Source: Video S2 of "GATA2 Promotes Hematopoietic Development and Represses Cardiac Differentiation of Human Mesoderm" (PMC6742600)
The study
The authors switch on GATA2 with doxycycline, or knock it out with CRISPR/Cas9 (exon 2, biallelic mutations), in human induced pluripotent stem cells (hiPSCs), and test what this does to the fates mesoderm cells take, including blood and heart.

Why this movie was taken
HiPSCs were put through a monolayer cardiac protocol using modulators of canonical Wnt signalling, over 20 days. Live cultures were monitored for beating as a functional readout. This clip should be GATA2-knockout clone CL19, without Dox. It is a single panel of transmitted light, with no fluorescent marker described. Day of filming, frame interval and scale are not given. The paper does not identify the rounded pale areas in view. Whole-image shifts could come from the camera or stage.

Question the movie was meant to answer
Does the culture show any movement of its own, and if so where, and with what rhythm and extent?

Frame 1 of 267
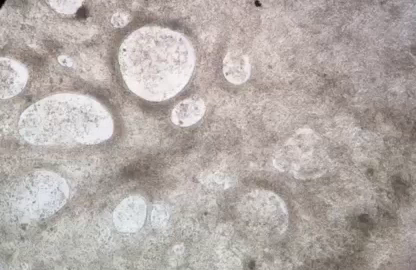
The GATA2-knockout hiPSCs have grown into a dense, continuous sheet after being steered through mesoderm by timed Wnt modulation, activation first and then inhibition in protocols of this kind. Individual cell borders cannot be resolved, and the thickness of the sheet varies: it absorbs and scatters more light in dense ridges, several of which wrap the rims of rounded, sharply bounded clear areas. Those areas could be gaps in the sheet, with debris or sparse cells on the dish floor, or fluid-filled domes or cysts; the smooth, convex rims would suit either a tissue under tension or a pressurised cavity.

If cardiomyocytes are present, their pacemaker-like cells should depolarise spontaneously, gap junctions should pass the action potential on, and calcium entering each cell should trigger further release from the sarcoplasmic reticulum, so that actin and myosin shorten the sarcomeres. In other hiPSC cultures this makes whole sheets twitch about once a second, give or take. The test is whether mesoderm lacking GATA2, a factor associated with blood fate, can build such a coupled, contracting tissue. The compliant rims should reveal any pull, as local deformation rather than a shift of the whole field. One frame shows shape only, so contraction is still undetermined.

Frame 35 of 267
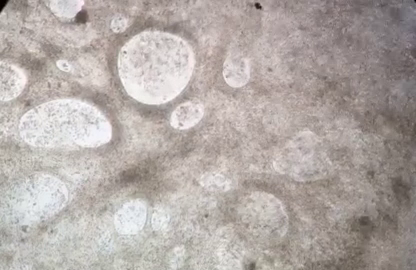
The knockout sheet has now shown movement of its own: a brief local pull, consistent with a contracting patch of cardiomyocytes. It starts near frame 13 in the tissue bordering the uninterrupted sheet, reaches the far rim of the largest clear area about two frames later and peaks near frame 17. That rim moves toward the uninterrupted sheet by about 9% of the area's width, and the area narrows by about 5%. Dense spots in the uninterrupted sheet and debris inside the gaps barely move. A stage shift would carry everything equally, so force is made within the tissue, probably by sarcomeres shortening together on a shared calcium rise.

The recoil does not stop at rest. The rims pass their starting position near frame 22 and swing the other way by about 4% of that width, leaving the flat-bottomed area shorter and shallower with an indented base through frame 35. A passive, heavily damped cell layer should stop at rest, so tissue on the far side may be contracting late and pulling back. Parts of hiPSC cardiomyocyte sheets do contract and relax at different times (PMC7511828). One cycle establishes no rhythm, and cardiomyocyte identity remains an inference without a marker.

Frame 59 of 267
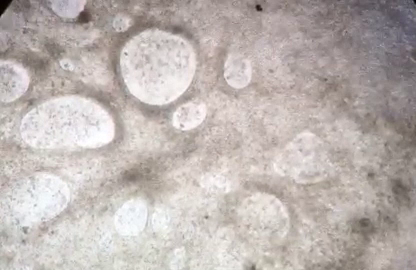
The knockout sheet eases back to its resting position, completing the cycle that began with the first pull. From frame 35 the tissue around the clear areas, which had swung away from the uninterrupted sheet, returns gradually: about halfway by frame 41 and nearly all the way by frames 46 to 49. The flat-bottomed area lengthens and deepens again, losing its basal indentation, and the largest area narrows slightly to its starting width. Dense spots in the uninterrupted sheet do not take part, so this is local strain. The recovered shape then persists through frame 59.

The return takes roughly 15 frames, against four or five for the pull, and it comes back to the starting shape instead of passing it. That suits slow relaxation better than a second beat. Late-contracting cells on the far side may be letting go, or the cell layer and its matrix may be re-equilibrating viscoelastically; rim motion alone cannot separate these. With only one full cycle there is still no measurable rhythm, though coupled cardiomyocytes remain the likely source of force.

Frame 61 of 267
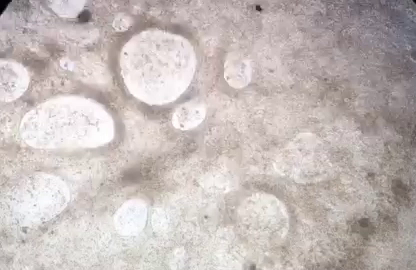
The knockout sheet is mechanically still over these two frames. The largest area keeps its width and height, the flat-bottomed area keeps its recovered form, and neither the tissue around them nor the uninterrupted sheet shows a new local pull. The abrupt change in fine texture is a video-compression refresh rather than cell movement.

A steady shape means the forces on the rims are balanced. The rims sit where they did before the first pull, to within a small fraction of that pull, so this is probably the relaxed state between beats, with calcium pumped back into the sarcoplasmic reticulum and sarcomeres re-lengthened. A sustained contraction is less likely, because it should hold the rims away from their starting position. Two frames are too few to measure a pause, and they add nothing to a rhythm.

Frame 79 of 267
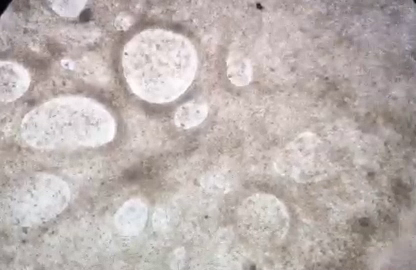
The knockout sheet begins to pull again after a rest, and the onset is sharp. The tissue holds its resting shape through frame 76. The first movement, at frames 77 to 78, is in the tissue around the small clear areas that border the uninterrupted sheet; the far rim of the largest area follows about two frames later. By frame 79 all these rims are moving toward the uninterrupted sheet. The largest area is still being carried without narrowing, since its leading side moved first, and its far rim has covered only about a quarter of the first pull. More distant areas and dense spots hardly move, so a stage shift cannot explain this.

The same direction and the same early site suggest the same coupled cardiomyocyte patch is firing again, once membrane and calcium stores have recovered, with neighbours recruited or dragged along through their junctions. Mechanical delay could also produce the lag, so the true electrical origin remains uncertain.

About 64 frames separate this onset from the first. Recurrence strengthens the case for spontaneous beating, but one interval is not a rhythm, and the peak and return stroke are not yet seen.

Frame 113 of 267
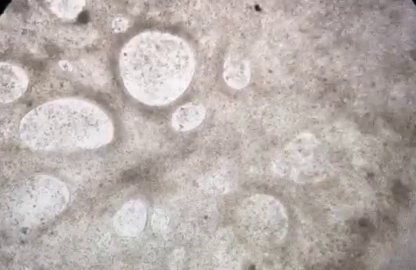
The knockout sheet completes a second full cycle: a pull, a fast recoil that overshoots, and a slow return. The pull peaks at frame 82, with the largest area about 5% narrower, and release begins at once. The rims are nearly halfway back by frame 84 and pass their resting position at frames 86 to 87. They keep moving away from the uninterrupted sheet until about frames 96 to 98, leaving the flat-bottomed area shorter and shallower. Both areas then ease back to their resting shape by about frame 112. Dense spots in the distant sheet hardly move.

The quick release fits a beat: calcium is probably cleared from the cytosol and sarcomeres let go. The overshoot repeats that of the first beat, so it belongs to the cycle. Elastic recoil in a damped layer would not be expected to pass rest, so a delayed contraction on the far side probably adds to it.

A speck inside the largest area stays behind as the rim retreats, so the cell layer probably slides over a steadier floor, favouring a gap in the sheet over a sealed dome. No third pull appears by frame 113.

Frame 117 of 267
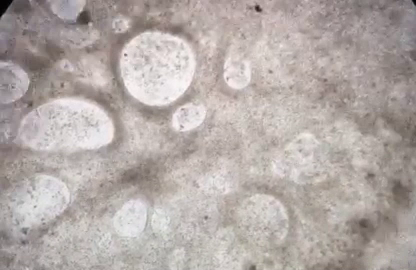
The knockout sheet stays close to its resting shape, with no new pull. The rims of the largest area and the tissue near it edge toward the uninterrupted sheet by frame 117, but only by a few percent of a full pull, no more than the drift shared by the whole field. This is probably the last of the slow return after the second beat. Sarcomeres in the presumed cardiomyocyte patch are probably relaxed, about 40 frames into the interval.

The darkening that spreads over the neighbouring clear areas from frame 116 crosses cell layer and open floor alike, so it is probably a shadow in the light path, not cells thickening or a calcium wave, which would be invisible here without an indicator. It also blurs the near corner of the flat-bottomed area, so that corner's apparent lengthening is not reliable evidence of strain.

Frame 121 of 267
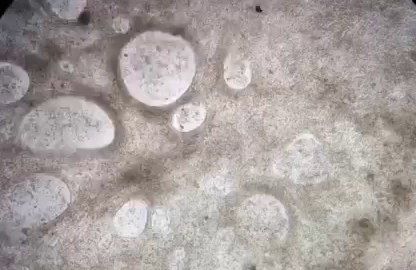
The knockout sheet is mechanically quiet here. Through frame 121 the rims of the largest area and its small neighbours stay put to within a slight displacement shared by the whole field, and the tissue between the clear areas is not stretched or compressed. The earlier pulls built from onset to peak in about five frames, so a comparable contraction starting at frame 117 would be obvious by now.

If coupled cardiomyocytes made the earlier pulls, the sheet is most likely between beats, with sarcomeres relaxed and the overshoot of the last beat fully recovered. A small, sustained tension cannot be excluded.

The shadow keeps spreading across cells and bare-looking floor without moving any rim, so it carries no sign of contraction. The flat-bottomed area's pointed corner looks rounded again once the image refreshes, confirming that its apparent lengthening was not tissue strain.

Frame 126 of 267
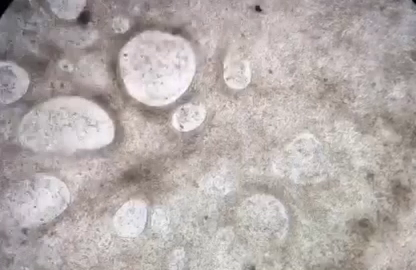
The knockout sheet stays mechanically at rest. Through frame 126 the rims of the largest area, its small neighbours and the flat-bottomed area hold their shape and spacing, and the tissue between them shows no directional pull, only shifts too small to count as strain.

About 48 frames have passed since the second pull began. That is shorter than the 64 or so frames between the first two onsets, so a quiet sheet is what slow, regular firing would give, and no beat needs to have been missed. During such a pause, pacemaker-like cells are probably depolarising slowly toward threshold, which transmitted light cannot show.

The shadow starts to lift by frame 126, brightening clear areas and nearby tissue while the rims stay put. This reversal supports a change in illumination, not in cell thickness or contraction.

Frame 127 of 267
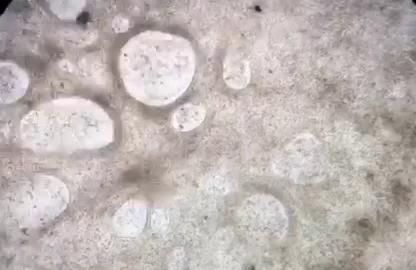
The knockout sheet makes no measurable pull in this single frame step. Dense specks in the tissue between the clear areas stay in place, as does the speck inside the largest area, and that area's rim holds its position. The flat-bottomed area looks very slightly narrower and more angular at one corner, but the tissue beside it does not follow. A contracting patch should drag neighbouring cells in one direction through their junctions, so this small inward change on both sides is better explained by the image refreshing as the shadow continues to lift.

If coupled cardiomyocytes made the earlier pulls, their sarcomeres are probably still relaxed, with the sheet's elastic tension balanced around the rims. The pause is still shorter than the first interval between pulls, so there is no reason yet to think a beat was missed or was too weak to reach these rims.

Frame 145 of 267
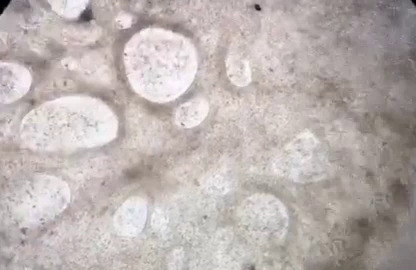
The knockout sheet pulls again, abruptly and in the same direction as before. The tissue stays quiet until frames 141 to 142, when the part bordering the uninterrupted sheet moves first. By frame 145 the rims of the largest area and its small neighbours have moved most of the way toward the uninterrupted sheet, and the largest has narrowed. The flat-bottomed area lengthens because its near edge is drawn along while its far edge lags. The distant areas and dense spots barely move, so this is local strain, not a stage shift.

Sarcomeres in a coupled cardiomyocyte patch are probably shortening together and stretching the tissue behind them. The near rim of the largest area closes on the speck inside it, which hardly moves, strengthening the case for a gap over a fixed floor.

The onset comes about 64 frames after the second, the same gap as between the first two. With the same direction and the same leading tissue, this suggests a regular pacemaker driving one patch. The peak and return stroke are not yet visible.

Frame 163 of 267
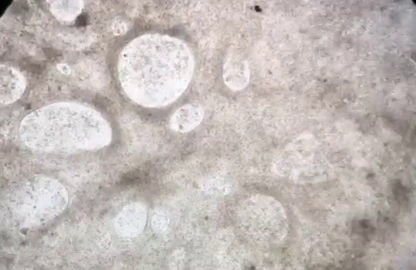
The knockout sheet finishes the third pull and again recoils past its resting position. The rims are farthest displaced at frames 146 to 147, are about halfway back by frame 149 and cross rest at about frame 151. They then move on more slowly, away from the uninterrupted sheet, to an extreme at frames 161 to 164. The largest area ends slightly wider, as its near rim retreats from the almost stationary speck inside, again suggesting a cell layer sliding over a fixed floor. The flat-bottomed area becomes shorter and shallower because its near edge and roof swing furthest, while its far edge and the distant dense spots move little.

Sarcomeres in the leading cardiomyocyte patch are probably relaxing as calcium is cleared. Pull and release to the rest position take about 9 frames, as before, and the overshoot matches the earlier ones in size and timing. Such a repeatable reversal suits a later contraction of tissue on the far side, stretching the patch that has already relaxed, though an elastic contribution cannot be excluded.

At frame 163 the sheet is therefore not yet at rest. The altered texture of the uninterrupted sheet is optical or a compression effect.

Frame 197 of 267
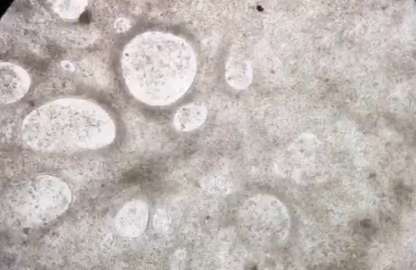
The knockout sheet returns from its overshoot and then rests, with no new pull. From about frame 164 the tissue around the clear areas moves slowly back toward the uninterrupted sheet, halfway by frame 170 and complete by about frame 180. The roof of the flat-bottomed area rises, the area lengthens and deepens to its resting form, and the largest area loses its slight extra width. From frame 180 to 197 the rims move only with the slow drift shared by the whole field.

The same slow return followed the first two beats, so each cycle has three parts: a quick pull, a quick recoil that passes rest, and a slow recovery. Fading contraction on the far side could set the last part, as could viscoelastic re-equilibration of cells and matrix.

About 54 frames have passed since the third pull began, still short of the 64 frame spacing seen twice. The presumed cardiomyocyte patch is therefore probably in its ordinary pause, and nothing suggests a missed beat. The altered tone and texture of the uninterrupted sheet are probably lighting and compression, since its dense spots follow the drift.

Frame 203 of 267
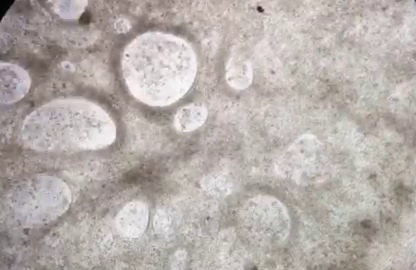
The knockout sheet stays mechanically at rest, with no new pull through frame 203. The rims of the largest area and its small neighbours shift only about as far as the dense spots in the distant sheet, and the speck inside the largest area keeps its distance from the near rim, which closed on it during the pull near frame 145. The edge of the flat-bottomed area nearest the uninterrupted sheet does not advance measurably.

If coupled cardiomyocytes drive the pulls, their sarcomeres are probably still relaxed while the pacemaker cells approach threshold. About 60 frames have passed since the last onset. The two earlier gaps were both about 64 frames, so if the pacing is steady the next beat should start within a few frames.

A shadow again dims several clear areas and nearby tissue while the rims stay put. The paler band under the flat-bottomed area's roof at frame 203 is therefore more likely shading or compression than cells moving inward.

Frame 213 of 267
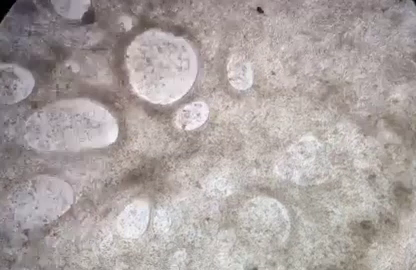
The knockout sheet pulls a fourth time, on schedule and in the same direction, so the rhythm is now regular. The tissue bordering the uninterrupted sheet begins to move at about frames 205 to 206 and the far rim of the largest area at frame 207. The pull peaks at frame 211, with the largest area about 5% narrower and dense spots in the uninterrupted sheet nearly still. The flat-bottomed area lengthens as its near edge is drawn along. By frame 213 that edge and the rims of the largest area have come back by roughly 40%, so relaxation has begun. The near rim of the largest area reaches the speck inside it, again as if the cell layer slides over a fixed floor.

All three gaps between onsets are about 64 to 65 frames, and the pulls match in size to within about a tenth. Slow, regular firing of a coupled cardiomyocyte patch, set by a spontaneous pacemaker, fits well. The repeated lead of about two frames suggests that contraction begins on the side of the uninterrupted sheet and spreads toward the largest gaps, although motion alone does not map the electrical wave.

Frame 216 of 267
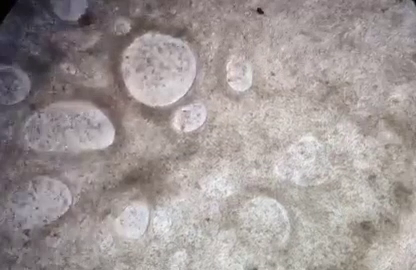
The knockout sheet is releasing the pull that peaked near frame 211. Tissue around the largest area and its neighbours recoils away from the uninterrupted sheet, moving most over the first two frame steps and slowing by frame 216, while that sheet's dense spots stay put. The largest area widens as its near rim retreats faster than the speck inside. By frame 216 that rim is back near its resting position, while the near edge and roof of the flat-bottomed area have already passed theirs, leaving it shorter and shallower than at rest.

Sarcomeres in the leading cardiomyocyte patch are probably letting go as calcium is cleared. Pull and release to rest take about 9 frames, as in the earlier beats. The recoil is again passing rest first around the flat-bottomed area, where the earlier overshoots were largest, as expected if tissue on that side contracts later and pulls back. The shadow deepens again over the cells and clear areas farthest from the uninterrupted sheet, but it cannot produce this graded recoil.

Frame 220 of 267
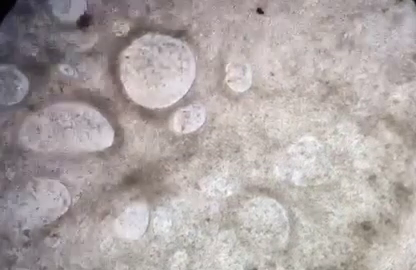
The knockout sheet carries on past its resting position, entering the overshoot that followed each earlier beat. Between frames 216 and 220 the rims of the largest area and its small neighbours move further from the uninterrupted sheet, more slowly than in the first recoil, by about a quarter of the pull. The speck inside the largest area stays behind as the near rim retreats, and that sheet's dense spots hardly move, so this is strain within the tissue. The roof of the flat-bottomed area sinks and its near edge retreats, leaving it shallower and shorter.

Sarcomeres in the leading cardiomyocyte patch are probably relaxed by now, so elastic recoil toward rest cannot easily explain movement beyond it. Later contraction of tissue on the far side is the likelier cause, but no marker here shows it.

At frame 220 the flat-bottomed area's far edge seems suddenly further out and the largest area slightly longer, but both jumps coincide with a coarse image refresh and are not reliable movement.

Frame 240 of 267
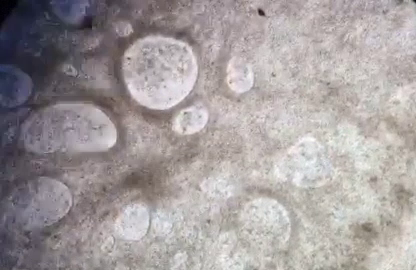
The knockout sheet reaches the far point of its overshoot and returns to rest, with no new pull. The rims are farthest from the uninterrupted sheet at about frames 222 to 226. They hold nearly still to about frame 233, then come back with the surrounding tissue, reaching rest near frame 240. By then the near rim of the largest area lies closer to its speck, and the flat-bottomed area's near edge and roof have moved back toward their resting positions. Dense spots in the uninterrupted sheet show only the slow drift.

The same swing and slow return followed all three earlier beats, so it is part of each cycle. Sarcomeres in the leading cardiomyocyte patch are probably relaxed throughout. The return may reflect late-contracting tissue on the far side letting go, or slow viscoelastic re-equilibration.

At intervals of 64 to 65 frames, the next beat would begin near frame 271, after the movie ends. The deepening shadow is unrelated to this motion.

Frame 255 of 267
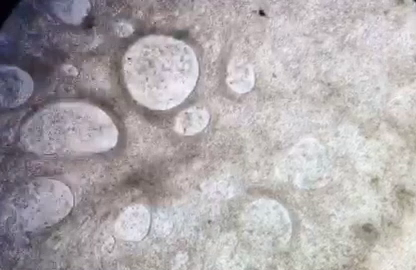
The knockout sheet stays at rest through frame 255, as expected between slow beats. The largest area keeps its size to within the refresh and drift, and its near rim keeps its distance from the speck inside, the gap that closed during earlier pulls. The tissue and dense spots share only a slight drift, with no gradient toward the uninterrupted sheet. Sarcomeres in the presumed cardiomyocyte patch are therefore probably still relaxed.

The flat-bottomed area looks deeper by frame 243 as its roof completes its return from the overshoot. Its more domed look by frame 247 and slightly greater length by frame 255 coincide with detail returning after the coarse image at frame 240, so they are weak evidence of strain.

About 48 frames have passed since the last pull began. Continued quiet fits the regular spacing of 64 to 65 frames, which puts the next beat just beyond the movie's end. The shadow fluctuates without moving any rim.

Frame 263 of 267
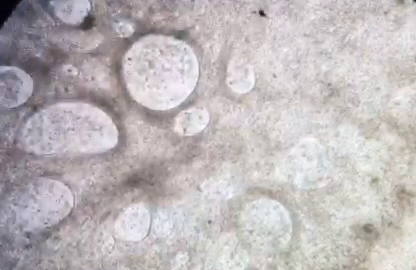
The knockout sheet stays at rest through frame 263, and the presumed cardiomyocyte patch is probably still in the relaxed part of its cycle. The rims of the largest area and its neighbours hold their positions, the near rim keeps its distance from the speck inside, and dense spots in the uninterrupted sheet stay put. The flat-bottomed area keeps its domed roof and length to within the image refresh, so recovery from the last overshoot is over.

About 56 frames have passed since the last pull began. That is still shorter than the 64 to 65 frames between earlier onsets, so this quiet fits slow, regular pacemaking and does not suggest a missed beat. Four closely similar pulls, strongest around the largest clear area, suggest that mesoderm without GATA2 can still form coupled, beating tissue, although no marker here confirms the cell type. The shadow lifts from about frame 262 without moving any rim.

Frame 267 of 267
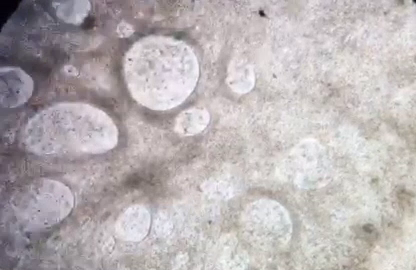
The knockout sheet makes no clear new pull before the movie ends, so the presumed cardiomyocyte patch is probably still relaxed. Through frame 266 the rims hold still. At frame 267 the near rim of the largest area lies very slightly closer to its speck, but this arrives in one step with an image refresh, and the near edge of the flat-bottomed area stays put, although earlier pulls drew it along. The refresh and returning shadow explain this better than contraction.

The three gaps between onsets were each 64 to 65 frames, so the next beat would begin near frame 271, just after the end.

The culture therefore moves on its own: four matching pulls, each followed by a recoil past rest and a slow return, strongest around the largest clear area. The rhythm is slow and regular, but has no rate in seconds because the frame interval is unknown. Tissue lacking GATA2 probably formed a coupled, contracting patch; this movie alone cannot say whether it beats as widely or often as unmodified cells.

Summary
GATA2-knockout cells formed a dense sheet with rounded clear areas, probably gaps over the dish floor. The sheet pulled four times toward its uninterrupted part, peaking at about frames 17, 82, 146 and 211. Each cycle had three parts: a pull lasting 4 to 5 frames, a recoil that reached rest about 5 frames later and swung past it by roughly 40% of the pull, and a slow return complete about 30 frames after the peak. The change near frame 43 was this return, not a beat. Onsets were 64 to 65 frames apart, every time. The likely source is a coupled cardiomyocyte patch: a spontaneous pacemaker depolarises, gap junctions spread the action potential, calcium drives sarcomere shortening, and neighbours are recruited or dragged along. Calcium clearance would then let the patch relax.

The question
Yes, the culture moves on its own. Movement is strongest around the largest clear area, whose far rim shifts by about 9% of its width, and fades to almost nothing in the distant uninterrupted sheet and in debris inside the gaps, so it is not a stage shift. The rhythm is slow and regular, and the four pulls match in size to within about a tenth. The frame interval is unknown; if the film runs in real time at 25 to 30 frames per second, it would be roughly 25 beats a minute. Cooling on the stage could contribute, because hiPSC cardiomyocytes slow as temperature falls, in one case to about 0.5 beats per second at 24 °C (PMC10098744). What was probably the other knockout clone's film also shows tissue moving back and forth about every 65 frames. In the film that is probably the Dox-treated culture, no repeated local movement was found, but it is short and unevenly lit. No film shows an unmodified culture, so the effect of losing GATA2 cannot be judged here, and cardiomyocyte identity remains unproven without a marker.

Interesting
1. The recoil passes rest in all four beats and lingers on the other side. A passive, damped cell layer should simply stop, so a second region may contract later and pull back; parts of hiPSC cardiomyocyte sheets do contract and relax at different times (PMC7511828). The overshoot is secure, its cause a guess. Calcium or voltage imaging over a wider field, then local block of contraction, would test it.

2. Tissue bordering the uninterrupted sheet moves about two frames before the far rim of the largest area in every beat. Contraction may spread from that side. The order is secure; mechanical delay is an alternative. Voltage mapping followed by troponin T staining would locate the origin and the contractile cells.

3. Cells around the gaps seem to slide over a steadier floor: the rims move while debris inside stays. The sheet may be weakly anchored there. Fairly sure of the sliding, less of the anchoring. Focus through the gap, stain focal adhesions and track beads fixed to the dish.

